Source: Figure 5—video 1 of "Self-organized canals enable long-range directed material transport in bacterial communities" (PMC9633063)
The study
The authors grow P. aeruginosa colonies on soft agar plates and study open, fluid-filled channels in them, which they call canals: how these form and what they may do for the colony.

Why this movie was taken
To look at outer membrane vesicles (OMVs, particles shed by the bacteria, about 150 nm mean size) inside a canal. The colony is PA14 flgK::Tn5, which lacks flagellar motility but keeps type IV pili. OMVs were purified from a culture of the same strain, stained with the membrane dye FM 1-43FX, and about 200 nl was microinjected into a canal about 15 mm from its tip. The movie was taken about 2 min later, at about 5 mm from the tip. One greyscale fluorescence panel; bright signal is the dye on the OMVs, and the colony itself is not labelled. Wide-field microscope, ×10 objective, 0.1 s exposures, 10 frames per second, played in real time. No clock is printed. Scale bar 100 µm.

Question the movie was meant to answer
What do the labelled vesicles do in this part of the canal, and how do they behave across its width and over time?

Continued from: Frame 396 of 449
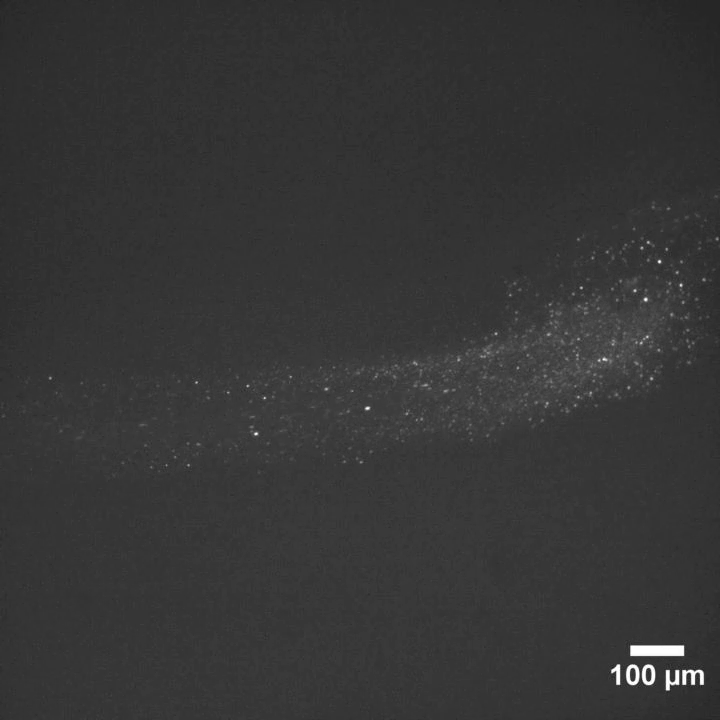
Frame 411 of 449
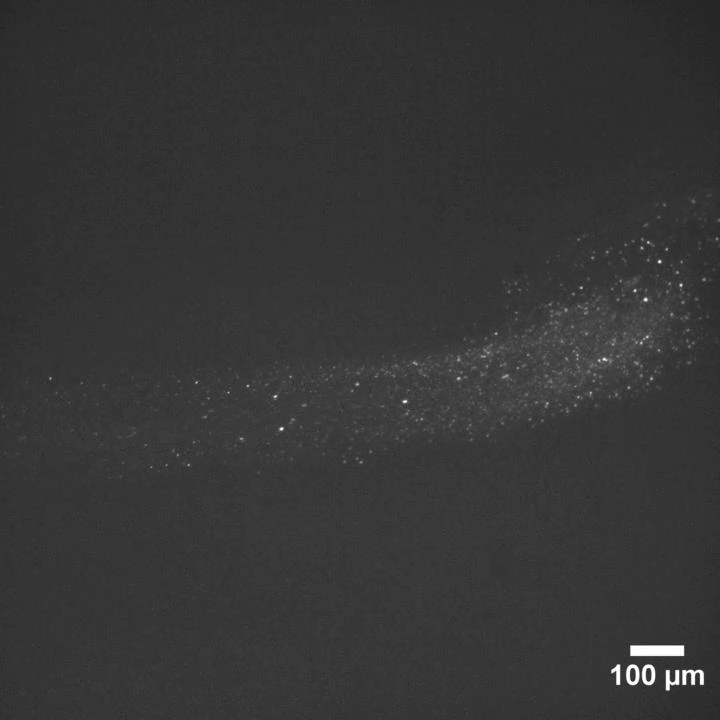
The canal's depth, rather than the vesicles' position across it, now best explains why the two bright clusters lag. The leading cluster slows again, from about 160 to 142 µm/s, although it travels close to the middle of the labelled band, where an elongated OMV a little farther along makes about 230. The trailing cluster makes about 97, with no obvious approach to the outer margin, and their gap reaches roughly 235 µm. Gradual settling into slower fluid near the floor therefore looks more likely than the sideways drift I suggested, though wide-field imaging cannot show depth directly.

Shear across the width also shows: a second OMV about 20 µm nearer the inner margin moves at roughly 120-130 µm/s, so the elongated one draws from about 40 to 90 µm ahead. Nearer that margin, the familiar slow OMV keeps to about 41 µm/s, and the one that passed it to about 117. The brightest bend OMVs and margin groups, and the OMV that stopped in the bend at 13.1 s, remain fixed at 13.7 s.

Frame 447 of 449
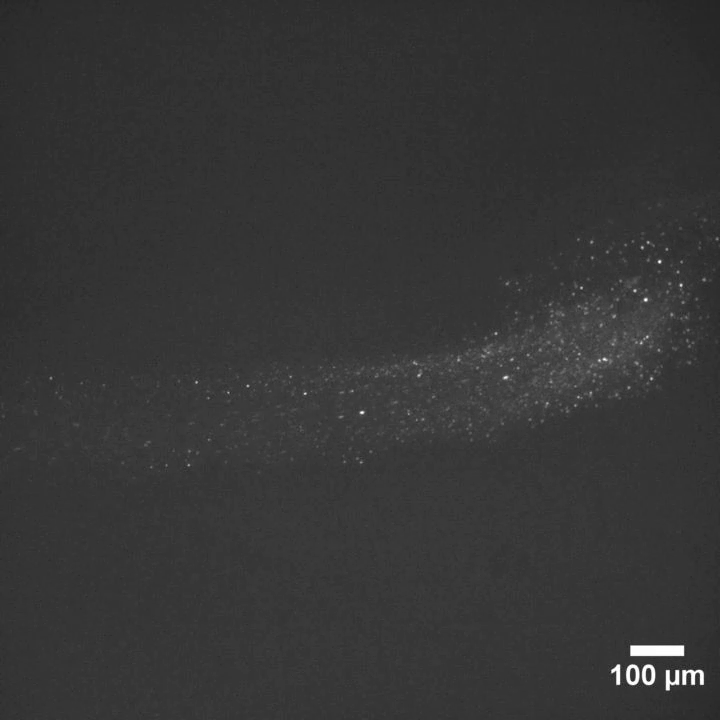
The canal speeds its two bright clusters up again, so progressive settling, which I favoured in the last two notes, no longer explains their earlier lag well. Over 1.2 s the leading cluster quickens from about 136 to around 180 µm/s and the trailing one from about 86 to roughly 150, while the gap between them grows from about 235 to 275 µm.

A general surge is unlikely. Toward the inner margin the OMV that passed the familiar slow one eases to about 97 µm/s, the slow one changes little at about 47, and another OMV nearer the bend slows from about 120 to 90. The clusters have probably entered faster layers, perhaps by wandering in depth, or a stretch where the canal's shape focuses the flow. Wide-field imaging cannot separate these.

The brightest bend OMVs and margin groups remain fixed at 14.9 s, and most positions held at the start still are. More have been filled than vacated since, so flow, capture and occasional release have coexisted throughout the movie, with the flow's drive and the cause of retention still unshown.

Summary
This *P. aeruginosa* canal works as an open conduit: its fluid carries OMVs along its length while its boundaries hold others. Taking 10 recorded images per second (each stored three times), the movie lasts 15 s. Mid-canal vesicles move together toward the bend at about 150-250 µm/s from start to end, with no decline or shared pulses. Such directed, sustained motion needs bulk flow, not Brownian motion; surfactant-driven flow is probable, since rhamnolipid-deficient colonies form no canals unless rhamnolipids are supplied (PMC9629828), but this movie does not test it.

Speed falls toward both margins, where vesicles creep at anything from a few to about 60 µm/s. At the bend the stream turns to the inner side, while the outer side holds only fixed vesicles. Two bright particles, probably clusters, entered by 10.0 s, slowed until about 13.7 s, then sped up by 14.9 s, so a simple settling account fails.

Most held OMVs, including the brightest in the bend, stayed fixed throughout, probably attached or trapped. Exchange was slow but real: several flowing OMVs stopped and stayed (6.5, 7.2, 9.6 and 13.1 s), and one held since the start let go at 8.7 s. Few vesicles appeared in the colony alongside, so the canal largely confined them.

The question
The labelled vesicles are transported along the canal: fast in the core, slower toward the margins and the inner rim, with a stationary fraction at both margins, in the bend and sometimes beneath the stream. The movie answers this clearly. Frames 1-3 show shared direction; 150-186 slow edge transport; 219 and 411 sustained core flow; 315-327 overtaking; 186-222 capture; 258-276 release; and 1 compared with 447 retention. It answers only partly how flow varies with depth, since wide-field imaging merges layers. Absolute speeds rest on the stated frame rate. Streaks span only about a third of each step, which 0.1 s exposures at 10 images per second would not give; if the images were really further apart, all speeds fall in proportion but their ratios hold. Flow toward the tip follows from the injection site, not from the frames. The driving force, the cause of retention and any benefit to the colony are not shown.

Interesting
1. Held and flowing vesicles exchange. Of the well-defined held positions, 135 were occupied at both start and end, 21 were newly filled and 14 vacated, although a few of these were short slips. Capture and release are certain; the small net gain is less so. Binding may be to matrix or cells, and some spots could be bacteria stained by carried-over dye. Inject free dye, inert beads and OMVs labelled another way, then compare matrix and pili mutants.

2. The stream cuts the bend on its inner side, past a slow, patchily supplied fringe, and leaves the outer bend still. Quiet zones could prolong contact between vesicles and colony cells. The flow pattern is fairly certain; shallowness as its cause is a guess. Confocal depth profiles and a second vesicle pulse would test it.

3. Bright clusters lag behind fainter vesicles on nearly the same track, then speed up. Wandering in depth, size or local canal shape could sort cargo. The speed changes are fairly certain, the explanation is not. Track beads of known sizes and densities in three dimensions.

